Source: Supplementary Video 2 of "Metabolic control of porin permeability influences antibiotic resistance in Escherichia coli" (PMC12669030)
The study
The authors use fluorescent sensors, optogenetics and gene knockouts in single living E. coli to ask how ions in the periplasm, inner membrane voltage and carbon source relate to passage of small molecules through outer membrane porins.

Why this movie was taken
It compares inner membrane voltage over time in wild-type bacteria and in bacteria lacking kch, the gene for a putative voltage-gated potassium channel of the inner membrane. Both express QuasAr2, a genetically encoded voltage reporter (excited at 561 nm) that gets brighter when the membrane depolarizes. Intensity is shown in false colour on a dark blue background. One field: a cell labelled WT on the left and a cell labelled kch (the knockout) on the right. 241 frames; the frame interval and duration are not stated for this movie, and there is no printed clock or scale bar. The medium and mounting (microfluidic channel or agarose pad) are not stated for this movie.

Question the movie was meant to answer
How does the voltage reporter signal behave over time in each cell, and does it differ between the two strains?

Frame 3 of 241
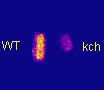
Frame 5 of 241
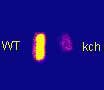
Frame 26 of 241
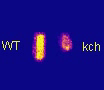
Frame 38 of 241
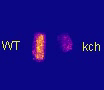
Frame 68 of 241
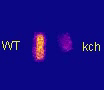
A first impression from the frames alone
Wild-type depolarizations often last several to tens of frames; whole-cell events without Kch last about one frame. Seen: the wild-type body stays at or near the display limit after frames 4-5 and again from 150 to 162, and holds shorter plateaus at 45-49 and 89-97. The knockout brightens as a whole only at 17, 23, 26, 198, 202 and 213, each time peaking for about one frame. Inference: Kch may not be needed to start depolarization but may prolong or stabilize the depolarized state. This is not the simple expectation for a potassium channel that only repolarizes. Potassium entry from a resting potential more negative than potassium equilibrium is one route. Another is that losing Kch changes potassium balance or pumping. There is one cell per strain, the starting brightness is unequal, and the wild type also has a one-frame event at 124.

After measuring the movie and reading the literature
Long voltage events in wild type, flickers without Kch
In this movie of one cell per strain, the normal bacterium's voltage reporter twice stays bright for tens of frames, while the bacterium lacking the Kch potassium channel only flickers for about one frame at a time; the paper's own graph already shows this contrast, although its text says the mutant has no such events.

No test available here can show that losing Kch causes the difference: there is one cell per strain, no second voltage movie and no complementation. What can be tested is whether the difference is in the pixels, and it is.

The wild-type cell twice jumps to a bright state within a few frames and fades over tens of frames. Three of its seven runs above twice baseline last five frames or more; in the kch cell none of six does, and all six last one frame. Those six are the frames the reader listed. A more sensitive test finds five weaker kch flickers, also brief, making eleven, against three brief outliers in the wild-type core. Wild-type core clips, but the largely unclipped rim is also long. A wild-type profile shrunk to kch brightness would still have been detected as a 14-frame run.

The six kch events are strong, 10-16 standard deviations above quiet frames. Lateral shift or blur does not explain them, and the same fit does find synthetic shifts. Three measurements go the other way. The kch image narrows slightly during events, and a corner of that cell flashes repeatedly. The wild-type left edge is raised in frames 196-202, around two kch events, though at the six events as a set the wild type shows no response. And the only wild-type flicker from rest, frame 124, coincides with a kch corner flash. An optical or reporter origin for some flickers is therefore not excluded.

The paper says such events were not detected in the knockout. Its Fig. 2d trace nevertheless shows long wild-type events and about six brief knockout spikes near twice baseline. The contrast is already in print, undiscussed as a matter of duration. The Fig. 2d montage resembles this movie's wild type at 12-frame steps, suggesting 0.5 s per frame, but the kch tile matching frame 97 lacks its bright corner, so that interval is provisional.

The proposed meaning, that Kch prolongs depolarizations that can begin without it, is untested. Wild type also shows spikes of about 1-3 s in high glucose in Fig. 3b, so having Kch does not by itself make events long. I slightly prefer a separate slow event that is missing from this knockout recording, through Kch directly or through its altered periplasm and lower baseline. The nearest independent result, in light-stressed E. coli, is of opposite polarity and over minutes: kch deletion spares the first event and changes what follows. Unclipped dwell times from many cells, with complementation, would decide.

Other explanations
1. Kch triggers the slow event (authors: Kch-mediated K+ flux into periplasm, porin opening, proton loss). For: 0 slow events in this knockout and none in the Fig. 2d knockout trace. Does not explain the flickers. Compatible with the preferred reading. Untested. About 40%.
2. Kch prolongs events that start without it (first reader). For: kch flickers reach 2.2-2.8x baseline. Against: WT also makes brief spikes (Fig. 3b), and shared initiation is not shown. Untested. About 20%.
3. Indirect state: knockout has lower baseline QuasAr2 signal, less periplasmic K+, more periplasmic H+ (Fig. 2b, c); this cell is also small and rounded. About 35%, overlaps with 1.
4. Shared illumination or stage disturbance. For: WT left edge is raised in frames 196-202, spanning kch events 198 and 202 (z 5.0 at 202, but -5.0 at 198); frame 124 coincides in both cells; over six whole-cell plus six corner frames the circular-shift p is 0.055. Against: for the six whole-cell events alone WT left, right, core and rim give p = 0.31-0.62; whole-trace high-pass correlation 0.01. Valid only if filmed together; the zeroed background leaves a composite possible. About 10%.
5. Focus or cell motion. For: kch width narrows (z -1.6 to -3.1), core rises more than edges, corner flashes recur at 97, 98, 104, 111, 124, 136. Against: fits, with positive control; axial tilt or defocus of a 3-D cell was not modelled. About 20%.
6. Dimness hides long kch events: rejected by injection.
7. Clipping makes WT events look long: it flattens peaks, but the rim is long too.

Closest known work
PMC12669030 (opened; source, nearest): Fig. 2d plots the same contrast. Differs: text says the knockout has no events and does not treat duration. Left as new: only the count and width of knockout flickers in this movie.
PMC11928028 (opened, eLife 2025): under blue light, kch deletion in E. coli keeps the first hyperpolarization and loses the repolarization and second peak (mean of 52 single cells, ThT). Same: Kch not needed for the first event but shapes what follows. Differs: opposite polarity, light stress, minutes, dye.
PMC13563188 (not opened; abstract): Kch activation by Zn2+ or Cu2+; no cell voltage in the abstract.
PMC10015841, PMC6511025 (not opened; abstracts): bacterial voltage dynamics, no kch.
The original E. coli spiking paper was not found in this set.

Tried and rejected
Repeated frames: none. Dimness hiding long kch events: injected WT profile recovered. Clipping as sole cause of long WT events: rim also long. Lateral shift, blur or sharpening of the kch image: at most 0.04 R2 gain, and the fit finds synthetic shifts. Corner flash as source of the six whole-cell events: they survive masking. Shared glitch: not supported for the six events (p 0.31-0.62) but not excluded for 124 or 196-202. Fig. 2d trace as this movie: spacing differs. Searches for Kch and depolarization duration: none found in the open set.

